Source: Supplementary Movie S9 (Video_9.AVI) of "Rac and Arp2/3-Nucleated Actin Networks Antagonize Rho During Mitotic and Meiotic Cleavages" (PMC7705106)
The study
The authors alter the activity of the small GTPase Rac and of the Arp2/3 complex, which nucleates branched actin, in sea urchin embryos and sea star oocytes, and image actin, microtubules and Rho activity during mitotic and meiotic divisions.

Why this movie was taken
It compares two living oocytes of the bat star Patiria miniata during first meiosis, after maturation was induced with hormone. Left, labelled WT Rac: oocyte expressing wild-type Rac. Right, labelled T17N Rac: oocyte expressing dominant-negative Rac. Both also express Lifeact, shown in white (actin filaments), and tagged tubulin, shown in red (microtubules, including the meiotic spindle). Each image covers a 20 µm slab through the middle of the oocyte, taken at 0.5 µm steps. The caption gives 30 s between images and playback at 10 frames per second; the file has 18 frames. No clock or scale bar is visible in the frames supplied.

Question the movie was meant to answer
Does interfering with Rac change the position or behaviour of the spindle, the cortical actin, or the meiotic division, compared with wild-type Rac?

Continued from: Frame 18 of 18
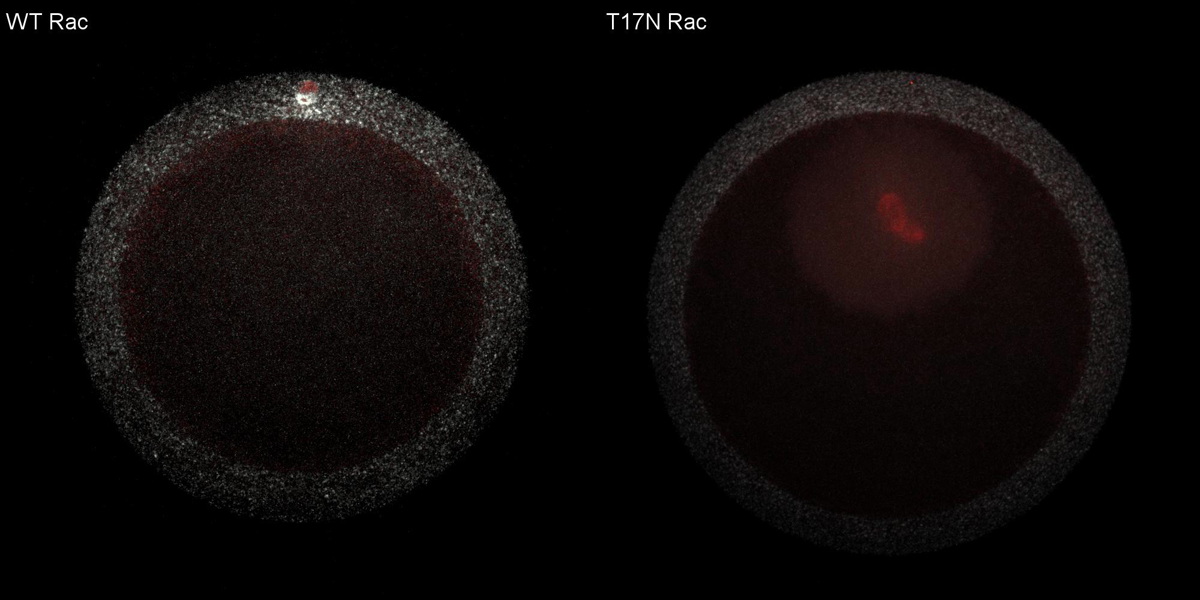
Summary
Sea star meiosis I is highly unequal because the spindle docks end-on at the animal cortex, where cytokinesis removes a tiny polar body. The wild-type Rac oocyte is already docked at 0 min, with bright actin patches around the spindle. By 1.5 min these patches dwindle and animal cortical actin clears while vegetal actin starts to rise. By 2.5 min, actin has recovered over the flanks but leaves a slightly bulging actin-poor cap over the spindle. The actin maximum then passes from vegetal to animal between about 2.5 and 4 min, as the oocyte narrows and the gap closes. By 4 min a Lifeact arc, probably one wall of an oblique contractile ring, crosses the outer half-spindle at the gap's rim. By 6–6.5 min it appears as a ring around a shrinking tubulin spot, while the animal pole is flattest. The oocyte is rounder again by 8 min. At 8.5 min, a nearly closed neck still contains tubulin, so abscission is not shown. A Rho-driven contraction wave, known in sea star oocytes (PMC5636809), could explain this sequence, but Rho is unlabelled.

The T17N spindle stays deep throughout, with fine-textured cortical actin and no patches, actin wave, bud or ring. It turns steadily by roughly 45° and appears shorter, and its outer end recedes slightly from the cortex.

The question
Partly. Frames 1–18 clearly show that the T17N spindle remains away from the cortex, while the wild-type spindle is docked. Frames 4–18 show wild-type actin recovery, shape change and polar body formation, all absent from the T17N oocyte. This fits a need for Rac in spindle positioning, as reported for Rac1 in pig oocytes (PMC5046063). Whether Arp2/3 is the route is less clear: in this study's companion movie, an oocyte treated with the Arp2/3 inhibitor CK-666 has its spindle close beneath the cortex, although drug timing may differ. Wild-type docking occurred before the movie, and the T17N oocyte may be at an earlier stage. One pair over 8.5 min cannot separate failure from delay. Nor can it show whether Rac is needed for the ring or contraction, because the T17N oocyte may not have entered anaphase I.

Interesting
First, wild-type actin rises from the vegetal side, leaves a gap over the spindle, then closes in, and the contractile ring appears at the gap's rim (frames 4–9). Material from the nucleus, the spindle or chromatin may delay local actin assembly, leaving a weak site for bulging. The order is clear; its cause is uncertain. Displacing the spindle while imaging active Rho would test whether the gap follows it.

Second, the ring's opening shrinks in two ways. Between frames 12 and 13 it roughly halves while the outer width barely changes, as if actin builds inward. By frame 17 the outer edge has also drawn in by about a quarter to a third, so the ring does not simply fill. I am moderately confident, because tilt changes the view and the final opening is near the limit of resolution. Face-on imaging with labelled myosin and membrane, with or without microtubule depolymerization, would test this.

Third, the T17N spindle turns and its projected length falls by roughly a fifth within a persistent tubulin-rich zone (frames 1–18). Weak cortical attachment or ongoing assembly might explain this, but tilt in depth could too. The zone may be unmixed germinal vesicle material, marking an early stage. Three-dimensional imaging from germinal vesicle breakdown, with labelled chromosomes, would distinguish these.

